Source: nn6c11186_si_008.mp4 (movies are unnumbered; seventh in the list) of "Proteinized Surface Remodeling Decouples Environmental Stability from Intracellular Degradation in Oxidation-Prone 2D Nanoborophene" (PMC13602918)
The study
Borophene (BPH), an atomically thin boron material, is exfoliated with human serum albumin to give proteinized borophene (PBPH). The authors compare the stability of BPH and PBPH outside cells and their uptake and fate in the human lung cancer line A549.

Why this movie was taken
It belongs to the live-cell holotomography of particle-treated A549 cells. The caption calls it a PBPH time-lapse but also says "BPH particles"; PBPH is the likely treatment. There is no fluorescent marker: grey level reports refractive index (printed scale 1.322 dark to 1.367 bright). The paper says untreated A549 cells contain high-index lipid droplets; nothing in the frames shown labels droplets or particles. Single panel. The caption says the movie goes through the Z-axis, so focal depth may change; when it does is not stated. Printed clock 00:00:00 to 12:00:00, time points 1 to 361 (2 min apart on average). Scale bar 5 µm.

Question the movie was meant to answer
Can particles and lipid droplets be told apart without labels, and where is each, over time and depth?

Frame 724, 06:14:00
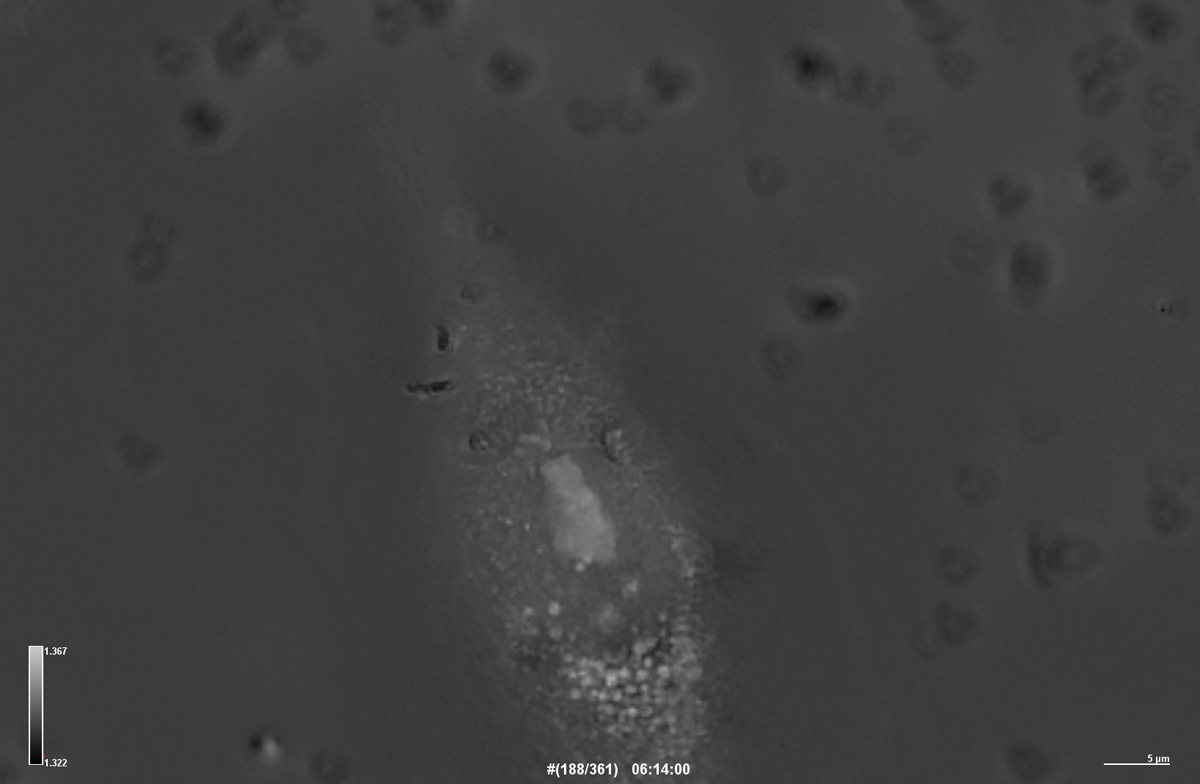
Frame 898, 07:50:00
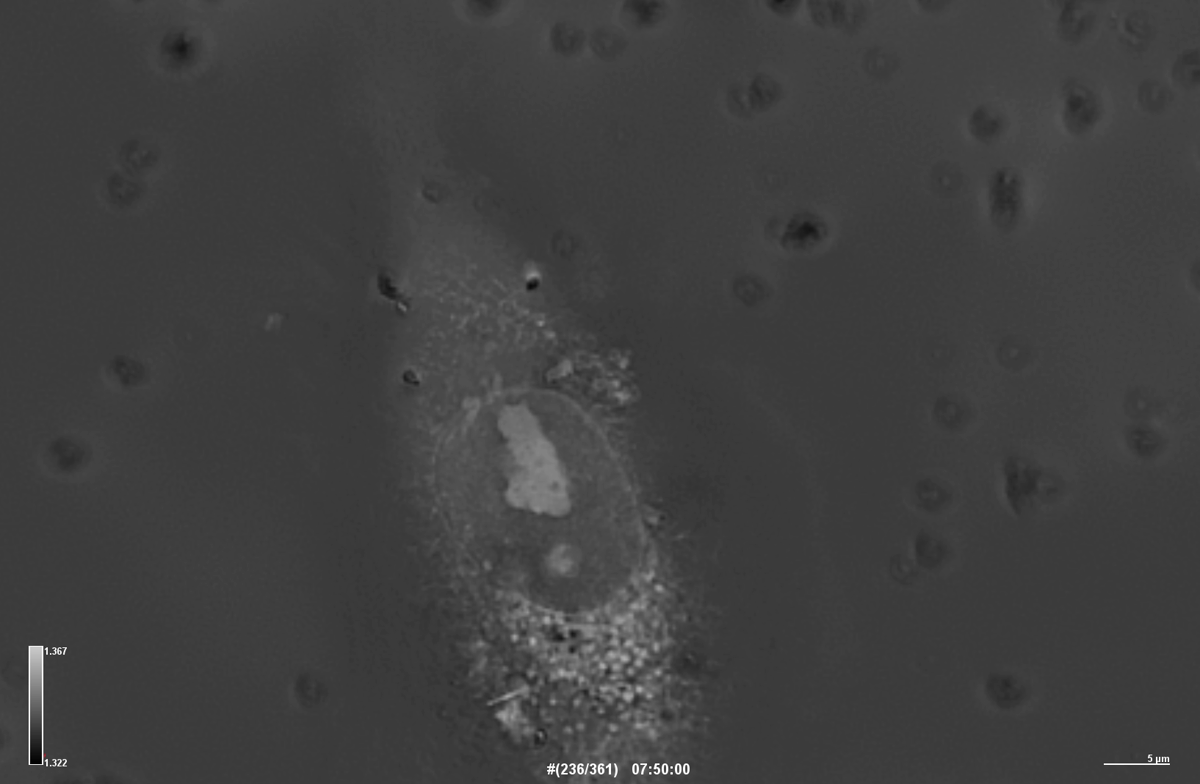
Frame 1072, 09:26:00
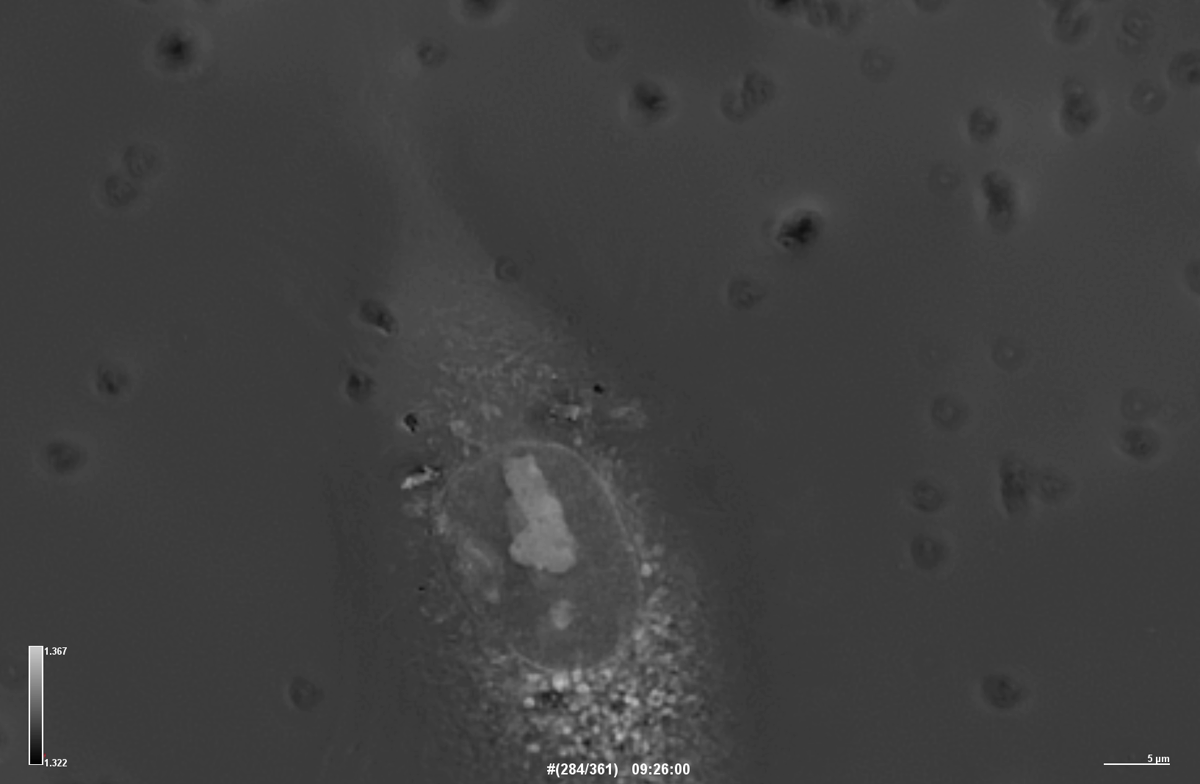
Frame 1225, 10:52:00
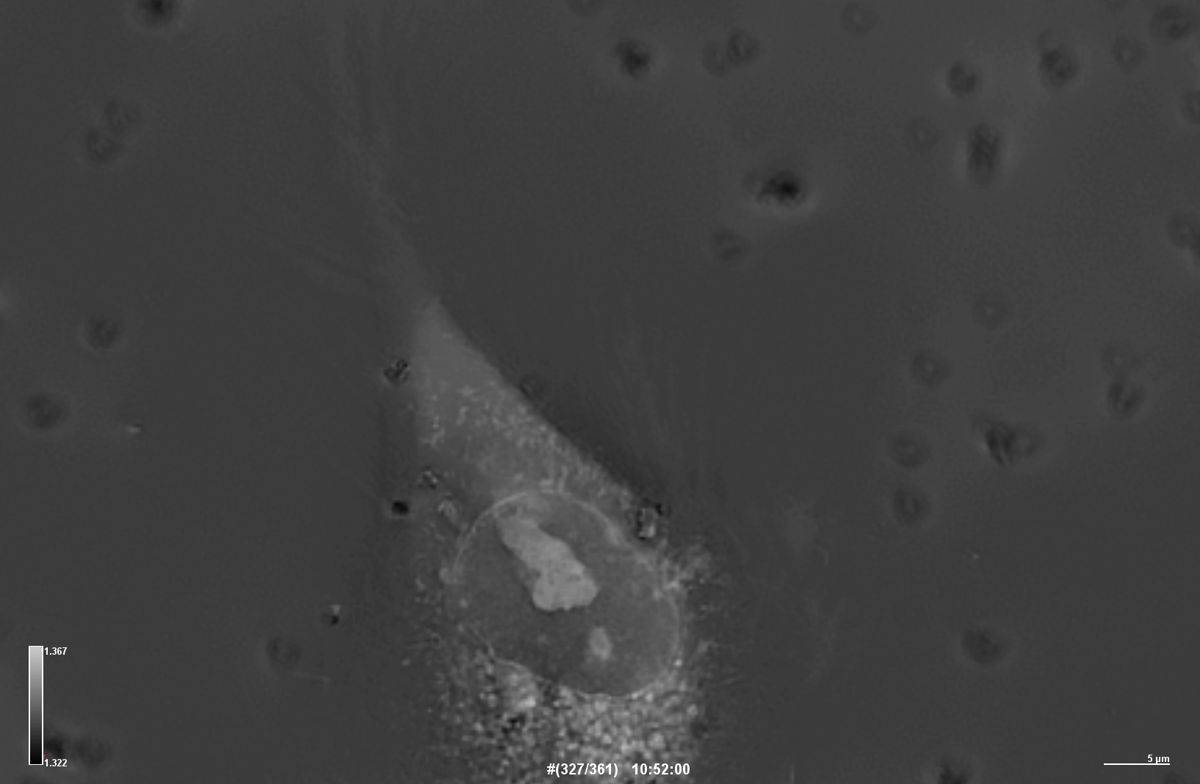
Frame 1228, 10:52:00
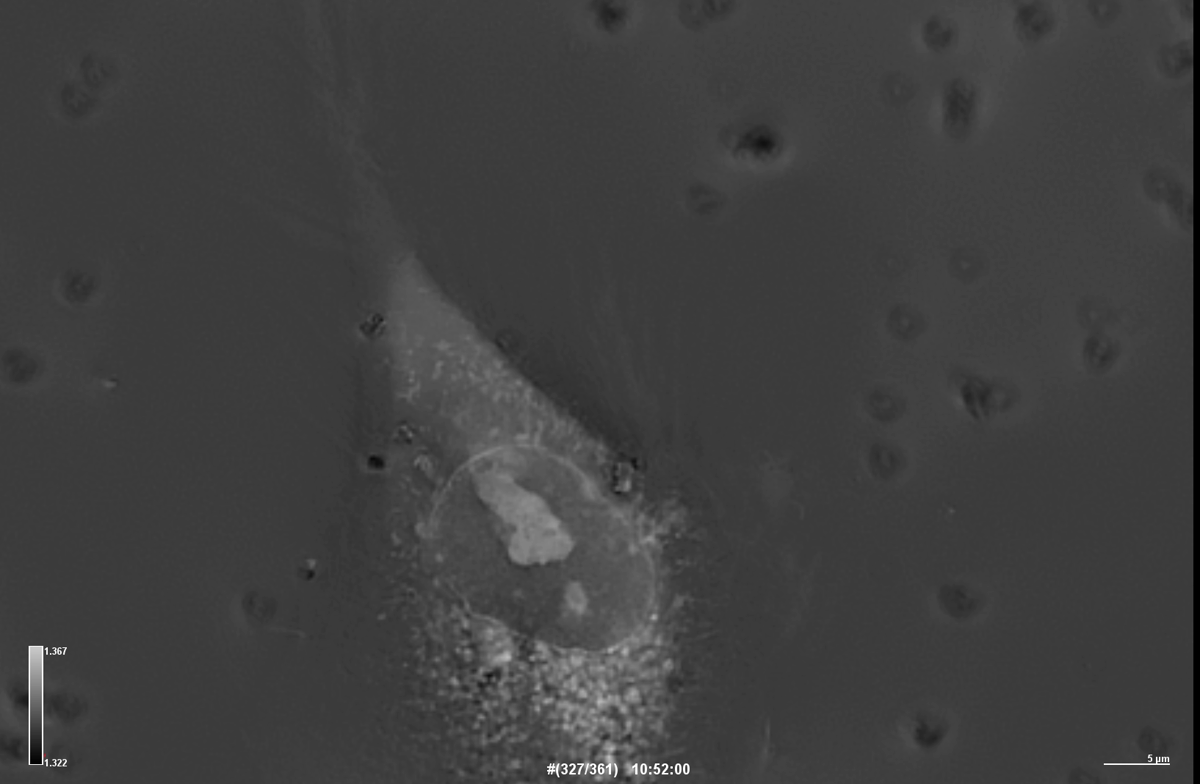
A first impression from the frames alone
A rod-and-clump aggregate travels about 10 µm rearward while the cell moves forward. The rod lies beside the droplets at 07:50 and turns by 08:22. A bright streak that is probably the same object moves stepwise along the flank and overlaps the nuclear margin by 09:26, while droplets stay ahead of the nucleus. Rearward flow of dorsal cortex would carry surface-bound particles this way and could delay uptake. Transport inside the cell remains possible, and the rod's identity throughout is only fairly secure.

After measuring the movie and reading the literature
Borophene clump moves backward on an advancing cell
In one lung cancer cell, a rod-shaped speck with an attached clump, probably stuck to the outside, crept about 10 micrometres backward in an hour and a half while the nucleus moved forward, which fits the long-known rearward movement of a cell's outer layer although particles farther back moved forward with the cell.

What cannot be tested comes first: this label-free movie has no membrane marker, outside-only stain, actin marker or inhibitor, so where the object sits and what moves it are inferred. The movement itself is seen, for one rod-and-clump pair in one A549 cell.

From 07:50 to 08:28 the pair is visible at nearly every time point; it is lost while focus crosses the middle of the nucleus, then reappears in the same arrangement. A line filter guided by hand-marked positions gives 140 px, 10.6 µm, of rearward travel by about 09:20, mean 0.10 µm/min, with a slow interval and a faster last leg; the rod turns 70-80° early on. Particles on the glass shift by at most 10 px while the nucleolus goes 4.2 µm the other way, so this is neither drift nor a particle left behind. The late streak is defocused and scores lower, but the sharp pair returns at 10:14-10:20 behind the nucleus. A dark elongated object at the cell edge leads into it from about 07:00, and by about 11:00-11:40 dark rods form an arc over the rear of the nucleus, some projecting past the cell.

Not everything moves back. Of four objects looked at, the pair and a dot on the same flank go rearward, while two at or behind the rear of the nucleus go forward with the cell (by eye). That is convergence on a zone behind the nucleus, not a uniform sweep. Cortical flow into a moving rear cap would give it; so would contraction of the surface. I put outside carriage at about 70% and cortical flow specifically at about 50%. Carriage inside an endosome is less likely but not excluded.

Only 1 of 5 other movies opened repeats it, partly: a BPH rod moves about 5.5 µm toward its nucleus, with weak registration. An 8 h PBPH movie leans against; three were not measured. Whether a protein coat matters cannot be said. Delayed uptake is untested, and for HPV surface carriage promotes infection.

The source passages read do not report it; main figures were unavailable and the supplement was only keyword-searched. The nearest opened paper states that objects bound near a cell's edge are carried on the surface toward the nucleus, although published protrusion flow is about 20 times faster. This is one new instance of a known behaviour, useful as a caution that overlap with droplets in one plane may not mean uptake.

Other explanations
(a) Intracellular transport inside a macropinosome or endosome: about 15%. For: overlaps the droplets in projection, turns bright, and PBPH uptake is said to be macropinocytic. Against: slow one-way path with no reversal clearly beyond track scatter, arrival from the edge, free-ended rods in the later arc.
(b) Passive lagging on a tether while the cell slides forward: about 5%. Against: the rod moves 10.6 µm in the SUBSTRATE frame.
(c) Reshaping or contraction of the surface toward the nucleus without specific cortical flow: about 25%. For: front objects move back while rear objects move forward; the cell rounds up and its nucleus advances. Cannot be separated here from flow into a cap.
(d) Focus artefact or different rods: about 5%. Focus changes and may account for part of the apparent pause; the late streak (1042-1081) is the weakest link. Against: the paired rod and clump recur at 997-1006 and 1159-1168.
(e) Dark-to-bright change at 886-898 as uptake or material change: not supported, it coincides with a change of plane.

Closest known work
Nearest, PMC5299216 (opened, passages): poly-lysine beads on the lamellipodium of Swiss 3T3 cells move rearward and need actin turnover; its introduction states that a small object bound near the cell edge is carried on the surface toward the nucleus, at the speed of actin. Same: object from the edge, toward the nucleus. Differs: bead, fibroblast lamellipodium, inhibitors.
PMC2518865 (opened, passages): HPV-16 carried outside the membrane along protrusions by retrograde flow at 2.2 µm/min, promoting infection in sparse cells. Differs: filopodia, about 20 times faster; carriage helps entry.
Left as new: one borophene rod-and-clump in one A549 cell, by label-free holotomography. No new mechanism.
Abstracts only: PMC12849310, in detached Dictyostelium actomyosin flows but surface particles do not move, which speaks against assuming flow carries particles; PMC5636814, membrane turnover and flow; PMC12914502, label-free nanoparticle trafficking.
One search on graphene oxide and retrograde surface transport found no direct match.

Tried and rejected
Chained substrate registration over the file failed after frame 757 (view pan or zoom change); replaced by registration anchored to frame 898. First kymograph run gave no output. si_011 as a repeat: not counted, forward-moving particle and poor registration. Uniform rearward sweep of all surface particles: rejected, rear objects move forward. Dark-to-bright change as uptake: rejected, follows focus. Different rods at different depths: judged unlikely because rod and clump recur as a pair. In si_003 the track was dropped after frame 327, where registration failed.

